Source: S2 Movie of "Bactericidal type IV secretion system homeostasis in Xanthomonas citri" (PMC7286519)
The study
The authors examine how the plant pathogen X. citri regulates production of its type IV secretion system, an envelope-spanning machine that delivers proteins into neighbouring Gram-negative bacteria, and compare cells grown with different amounts of nutrients.

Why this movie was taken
It is the standard-nutrient comparison for a companion movie, started in parallel, on casamino acid-depleted medium. A mixed culture of X. citri and E. coli grows on an agar pad of AB medium with 0.2% sucrose and 0.2% casamino acids. Single panel, greyscale, apparently phase contrast; no fluorescent marker is shown, so the species are not colour-coded. The caption says X. citri cells are the smaller ones. White arrows mark regions where E. coli and X. citri cells come into contact. The exact strains are not stated for this movie. Scale bar 5 µm. The printed clock runs from 0 to 13 hours over 83 frames; the frame interval is not stated (about 9 to 10 min if even).

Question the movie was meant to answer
What happens to cells of the two species, over time and where they meet, when they grow together on nutrient-rich medium?

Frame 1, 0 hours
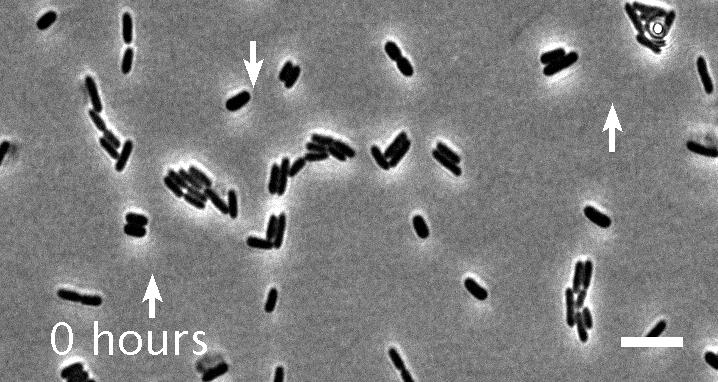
Two Gram-negative rods share a nutrient-rich agar surface and, as the film opens, are mostly intact and still largely apart. From other work, the *X. citri* type IV secretion system spans both membranes and delivers toxic effectors into a touching Gram-negative cell, attacking targets such as peptidoglycan and membrane lipids. Paired immunity proteins neutralise effectors a cell makes itself, although kin resisted wild-type neighbours even when several immunity proteins were missing (PMC10933484). Killing therefore needs contact, which here must come mainly from growth, as daughter cells push microcolonies into one another. The experiment asks what happens at those meetings when casamino acids supply amino acids for growth, and whether the weapon is used under these conditions.

With no species marker, I rely on size: the slender rods in chains and small rafts are probably *X. citri*, and the plumper rods, mostly single or paired, probably *E. coli*, though division stage blurs the distinction. Nearly all cells are uniformly phase-dark, as expected of dense cytoplasm inside an unbroken envelope; a lysed cell would turn pale. A few pale bodies beside dark cells could be cells that died before filming. Constricted rods and end-to-end pairs suggest that some cells are dividing or recently divided. The arrows point to mostly bare agar, so the marked contacts have yet to form.

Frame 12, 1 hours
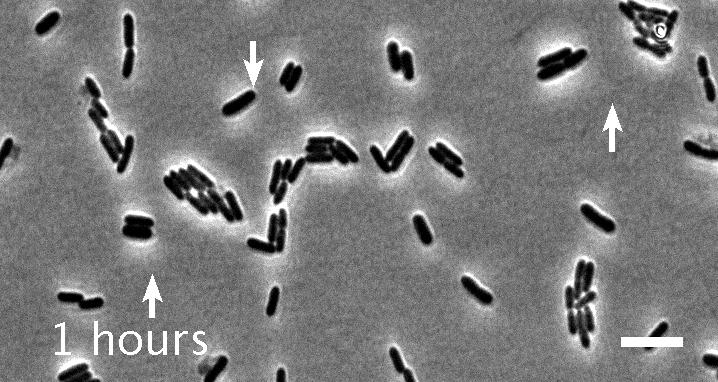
Both populations are adding biomass and dividing, with the casamino acids probably sparing them the cost of making amino acids from scratch. Isolated plump rods, probably *E. coli*, lengthen by roughly a third while keeping their width, consistent with wall insertion along the cylinder under turgor. Many slender rods lengthen less, but several complete division: cells in the left-hand chain and the central cluster split, and their daughters stay touching. This difference in elongation fits the size-based identities, although cell-cycle stage could contribute.

The constricted cell near the top finishes separating, and its daughters buckle from end-to-end to side-by-side, probably because growth against adhesion to the agar pushes them past each other. Such rearrangement builds compact kin groups before the species meet.

No intact cell clearly turns pale or disappears. The marked sites remain open, so this survival says little yet about type IV secretion; the cells there have not had the contact it requires.

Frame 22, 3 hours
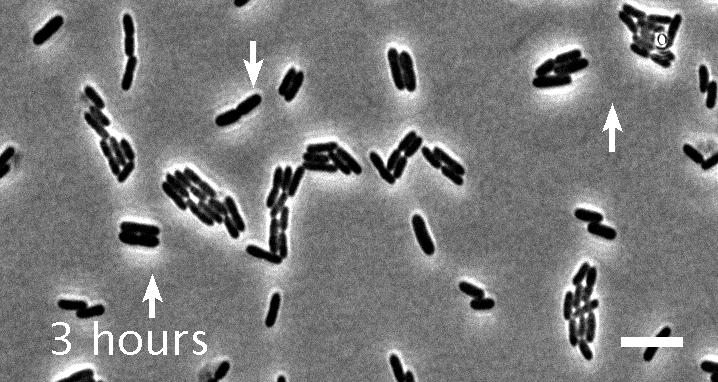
The plump, probable *E. coli* rods now turn the length gained earlier into division. Two isolated rods on the right pinch at midcell and split, the lower one first, and their daughters swing abruptly out of line. The stiff new poles probably stay joined until wall hydrolases cut the last septal peptidoglycan, and continued growth then pushes the daughters aside. The rod beneath the upper-left arrow is only now constricting, presumably at its FtsZ-guided division site, while a nearby rod still lengthens, so these cells are unsynchronised.

Roughly one division in three hours is slow for *E. coli*. Many laboratory strains cannot use sucrose, so casamino acids may be its main carbon source here, though temperature or lag could also contribute.

The slender, probable *X. citri* rods also extend and divide, closing gaps within the central chain. Cells inside rafts look greyer, probably from overlapping phase halos, but keep their outlines. I see no clear lysis, and the marked contacts have still not formed.

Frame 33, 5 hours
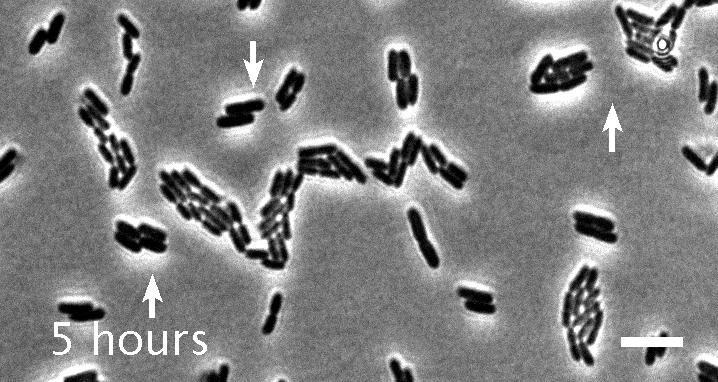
The probable *E. coli* rods keep dividing at the same slow, steady pace as before. The constricted rod at the upper-left arrow splits at about 4 hours; its daughters slip from end-to-end to side-by-side, then together gain about a quarter in area over the next 70 minutes. Isolated plump groups have doubled in area about every four hours since the start, so the slowness is not a lag that has worn off; the medium or temperature probably limits them. *E. coli* beside an *X. citri* strain in another agar-pad study doubled in roughly 80 to 90 minutes (PMC6759196).

Beside the lower-left arrow, two paired rods pinch almost together and become four, as expected of sisters sharing birth time and size at birth. The pair at top centre does the same, and its four-hour doubling matches *E. coli*.

The slender, probable *X. citri* cells also divide, but their doubling takes six hours or more. Growth tilts cells out of line in the central chain, whose lower end now meets the neighbouring raft. These are probably kin, so survival there does not test killing. The arrowed interspecies gaps remain open, and I see no clear lysis.

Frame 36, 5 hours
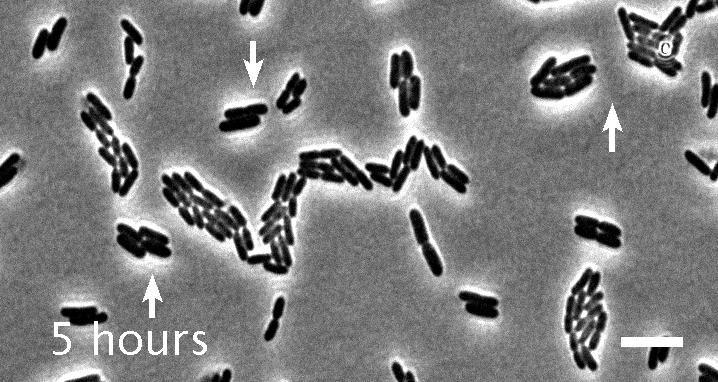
Growth is now closing the first interspecies gap. At the upper-left arrow, the two plump, probable *E. coli* sisters lengthen along their shared axis, bringing one pole closer to the slender, probable *X. citri* group beside them. Bare agar still separates them, so a contact-dependent weapon has no target there yet.

The right-hand plump pair beside the large slender raft pinches at midcell and becomes four cells, with both sisters dividing almost together, like the pair at the lower-left arrow earlier. The isolated plump rod below the central chain deepens its constriction and is nearly split end to end, probably in the last steps of septal wall synthesis and cleavage.

In the central chain, a long slender cell also pinches at midcell, and the small group near the upper-left arrow spreads slightly around its central gap. I see no clear loss of intact cells, so both populations are still expanding without a test of killing at the marked sites.

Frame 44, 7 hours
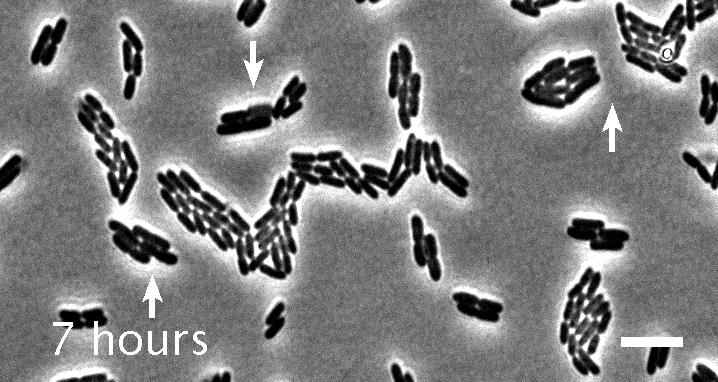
The first interspecies contact at a marked site is followed by the first apparent lysis. At the upper-left arrow, the upper of the two probable *E. coli* sisters first pinches in two; then, after 6 hours, growth brings the nearer daughter's pole against the slender, probable *X. citri* group. About 20 to 30 minutes later, at 7 hours, that daughter turns grey, probably from leaking dense cytoplasm through a breached envelope. The daughter farther away and the long rod alongside stay dark, as do the *X. citri* cells, so a focus change is unlikely.

Such a short delay fits type IV effectors attacking wall or membrane, and suggests the weapon works despite plentiful amino acids. The cell died well after its division had finished, which weakens but does not exclude spontaneous lysis.

Away from contact, probable *E. coli* keep growing: the rod below the central chain splits and its daughters snap side by side, while the lower-right pair pinches towards four. The other two arrowed gaps remain open.

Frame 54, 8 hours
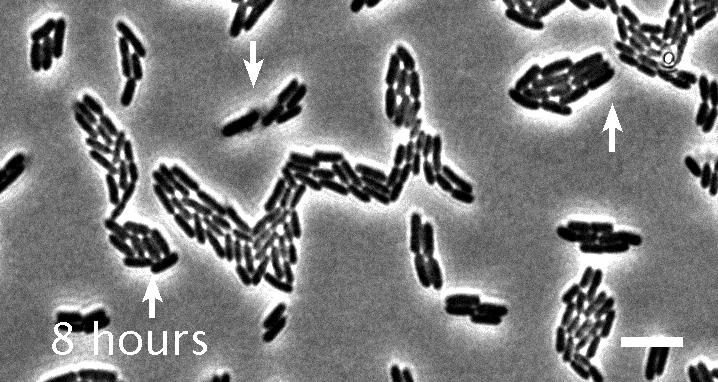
Probable *E. coli* now die at two separate contacts with *X. citri*. At the upper-left arrow, the long lower rod extends its pole onto the *X. citri* group and, just after the previous frame, goes from dark to gone within one frame interval, leaving a faint grey smear where it and its lysed neighbour lay. The only survivor is the daughter that lay farther from the contact; it keeps elongating, with debris between it and the intact *X. citri*. Such abrupt loss suggests the envelope ruptured under turgor, as expected if effectors weaken wall or membrane.

The top-centre group then shows the same pattern. Its lowest rod swings down until its pole rests on the central chain at about 7.5 hours, and roughly 50 minutes later it vanishes within one frame interval, leaving a grey smear. The chain cell it touched stays dark. This loss, with the group's *E. coli*-like growth, marks the group as probable *E. coli*. Deaths at two sites make spontaneous division failure less likely.

Two further tests begin: the left-hand slender chain grows down onto the plump cluster at the lower-left arrow, and the upper-right gap nearly closes; neither shows lysis yet.

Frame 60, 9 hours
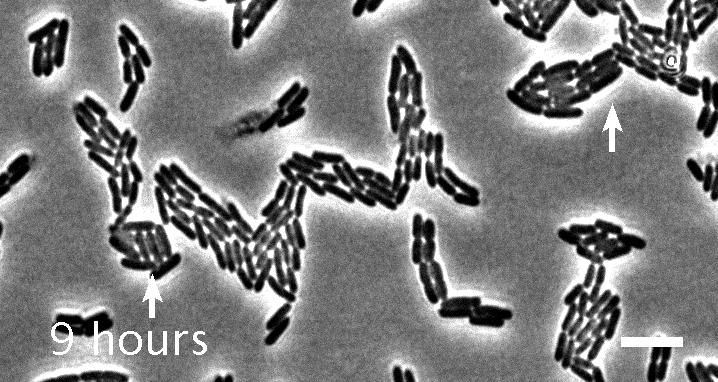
The *X. citri* group at the upper-left arrow has now outlasted every probable *E. coli* cell there. The last survivor stays dark for most of the interval as growth carries its pole back onto the slender group across the debris. Some 20 to 30 minutes after touching, it collapses within one frame interval into a mottled ghost, consistent with envelope rupture and loss of cytoplasm. Its neighbours' remains may therefore have delayed contact rather than prevented it. All three losses occurred beside intact, still-growing *X. citri*, which favours type IV killing over spontaneous lysis, though no secretion mutant is shown here.

The lower-left arrow now yields its first probable victim. The plump rod lying under the tip of the slender chain, touched for about an hour, fades to pale grey in the last frame while its neighbours keep their contrast, as expected of a leaking envelope rather than packing.

Growth closes the upper-right gap, so the plump raft now touches the slender network; its cells remain intact. The lower-right slender raft also reaches the plump group above it, without lysis yet. Below the central chain, the plump column meets only another plump group, probably kin.

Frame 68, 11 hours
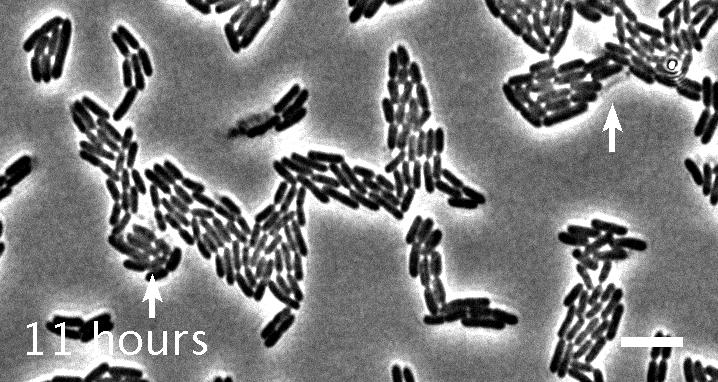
All three marked interfaces now show probable *E. coli* loss, which makes spontaneous lysis a poor explanation. At the lower-left arrow the grey rod under the chain tip is gone within a frame interval. The rod along the cluster's upper edge, touched by slender cells at both ends, vanishes at about 10.5 hours and leaves a pale smear, and the side facing the larger slender raft then breaks up too. Rods on the far edge stay dark.

At the upper-right arrow, the rod bordering the slender network greys abruptly more than an hour after contact, keeps a faint outline briefly, then fades to a smear, as expected when a breached envelope leaks cytoplasm. Its raft-mates remain dark and keep dividing, so death stays confined to the contact and a diffusible toxin is less likely.

A new front opens above the lower-right slender raft: the plump rod it has touched for over an hour begins to break up in the last frame, one end rounding into a dark blob. Neighbouring *X. citri* stay intact everywhere, and at the upper-left arrow one elongates into the debris, taking over its victims' space. Delays of about an hour or more at these three sites exceed those at the upper-left arrow, perhaps because effector delivery is infrequent.

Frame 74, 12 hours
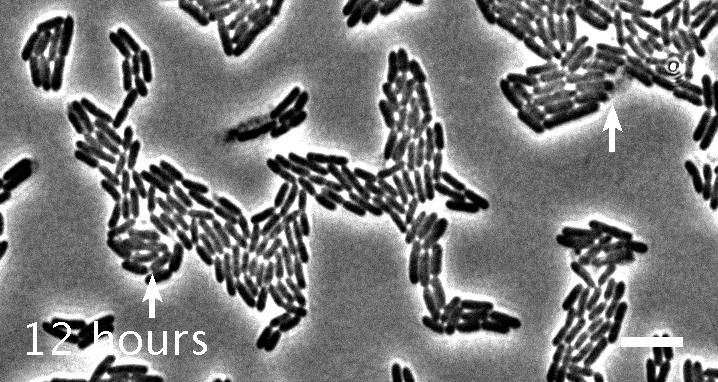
Killing continues at every active front, one cell at a time. Above the lower-right slender raft, the plump rod that began to break up is gone within one or two frame intervals, leaving a short-lived ghost and a dark fragment; the slender cells that touched it are unharmed, and a gap now separates them from the remaining plump rods.

At the upper-right arrow, the smear of the first victim disperses, and at about 11.5 hours the next rod in line blurs and leaks within two frame intervals. Rods deeper in the raft stay dark, so death advances inward only as the front row is removed. Rods from the colony above also wedge against the raft's top edge and approach the slender network; their species is unclear by width.

At the lower-left arrow, a rod on the side facing the larger slender raft turns from dark to pale within one frame interval late in the hour. Several other grey rods keep their outlines, so some greying there is probably packing rather than damage.

The central chain grows down onto the rods capping the plump column, opening a new contact with no death yet.

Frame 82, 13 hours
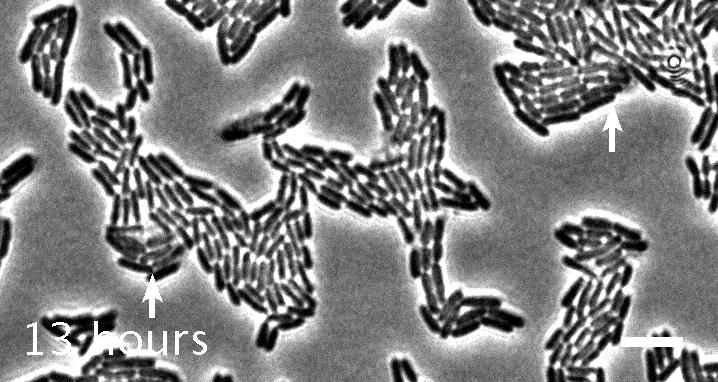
*X. citri* now lyses neighbours on five fronts at once, as growth has joined its chains and lengthened the border. Below the central chain, one plump rod capping the column disappears first, and the remaining cap cells vanish together within one frame interval midway through the hour, leaving faint debris. They had been touched for well under an hour. Rods farther down stay dark, and the chain stays intact. Such abrupt loss fits turgor rupturing an envelope weakened by effectors.

At the chain's upper edge, the top-centre *E. coli* group loses a second rod by fading, then the dark rod beside it greys and smears.

At the lower-left arrow, the large dark rod on the outer side collapses, and cells facing the chain dissolve into a pale patch that slender cells grow into. At the upper right, plump rods between the network and the colony above vanish one after another in successive frames, leaving wisps of debris; their deaths suggest they were *E. coli*. Near the lower-right raft another rod thins and pales, possibly a second loss there.

Overall, death is concentrated at the borders while *E. coli* away from them keep growing. This supports contact-dependent type IV killing despite plentiful nutrients, though proof needs a secretion mutant.

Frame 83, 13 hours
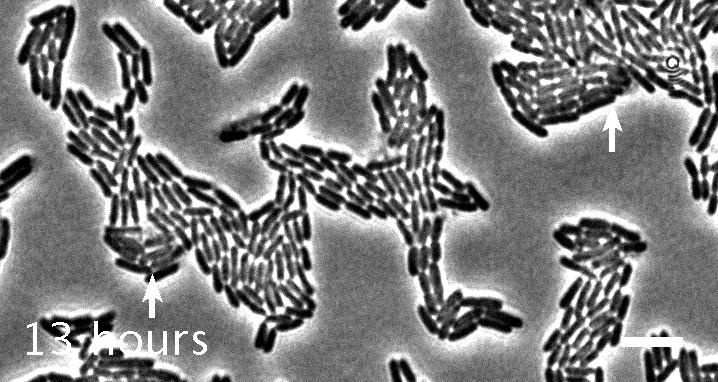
Neither population visibly changes over this last step, a single frame interval of about ten minutes. At a doubling time near four hours, an *E. coli* rod would lengthen by only about 3%, too little to judge here. I see no new lysis at the marked contacts: the *X. citri* chains stay intact, the grey cells at the lower-left arrow keep their outlines, and the upper-right raft is still damaged only along its edges.

Below the top-centre group, faint debris remains where cells were lost beside the chain, while the rods now lining that gap hold distinct outlines. As at the upper-left arrow, the gap may briefly spare them by interrupting contact.

In the small *X. citri* group at the upper-left arrow, cells that looked smeared a frame ago resolve into separate dark rods. A burst cell would not recover its outline, so that blur was tilt or focus, whereas the grey ghost of their last victim still lies beside them. Greying or blurring seen in only one frame should therefore not be counted as death.

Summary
*X. citri* and *E. coli* grow on a nutrient-rich surface until daughter cells push their microcolonies together. Known from other work, the *X. citri* type IV system delivers toxic effectors into touching Gram-negative cells, while kin resist them. Until about 6 hours both species elongate and divide, mostly apart, with no clear lysis; plump, probable *E. coli* groups double in area about every four hours and slender, probable *X. citri* groups in six or more. After 6 hours an *E. coli* pole touches *X. citri* at the upper-left arrow. That cell greys by 7 hours, a second vanishes within the next half hour and the last by 9. The top-centre group loses its touching cell at 8 hours, the lower-left cluster its first at 9, the upper-right raft at 10 and the group above the lower-right raft at 11. By 13 hours the column below the central chain is lysing too, and losses continue on the other open fronts. Greying or sudden disappearance, leaving debris, fits envelope rupture under turgor. *X. citri* survives and spreads into cleared space. *E. coli* persists away from the fronts: the upper-right raft grows from a few cells to a large group despite edge losses.

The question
On nutrient-rich medium both species multiply, and where they meet probable *E. coli* lyse, at least fifteen cells in all, while *X. citri* shows no clear death. The movie answers this clearly for the outcome, but only partly for the mechanism. The 0 and 5 hour frames show growth before marked contact; 7 to 9 hours show losses at the upper-left arrow; 9 to 13 hours show damage at the other two and at three unmarked contacts. Killing is incomplete, and packing makes some grey cells ambiguous. Species are inferred from size, growth rate and fate, and without a secretion mutant type IV killing remains the best explanation rather than proven. In the nutrient-poor companion movie plump rods at one marked front also disappear, roughly one and a half hours after contact, so killing is not confined to either medium; whether nutrients change its rate needs counts of many contacts.

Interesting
1. Contact-to-lysis delay varies, from under half an hour at the upper-left arrow to about 50 minutes at the top-centre group and more than an hour at the upper-right and lower-right rafts. Delivery may be infrequent, or targets may tolerate several hits. The variation is moderately certain, its cause unknown. Labelled species, a membrane-integrity dye and tagged secretion machines could time contact, delivery and lysis.

2. The faster grower loses every border yet keeps its interior. In models and experiments with another contact weapon, killing only at the interface lets large sensitive domains still expand (PMC4619000), and models predict that dead cells block further attack (PMC7274471). Here the last upper-left *E. coli* outlived its neighbours by about two hours behind their debris, then died soon after touching again. Confidence in shielding is low to moderate, since simple distance could explain it. Varying debris clearance, or spacing cells in microchannels, could test it.

3. Some cells vanish within one frame interval, whereas others grey with a persisting outline or leave a ghost that lasts for hours. This could reflect different effectors breaching membrane or wall, or different stages of one death. Confidence is low because packing also greys cells. Single-effector strains, membrane and cytoplasmic reporters, and faster imaging could separate these.

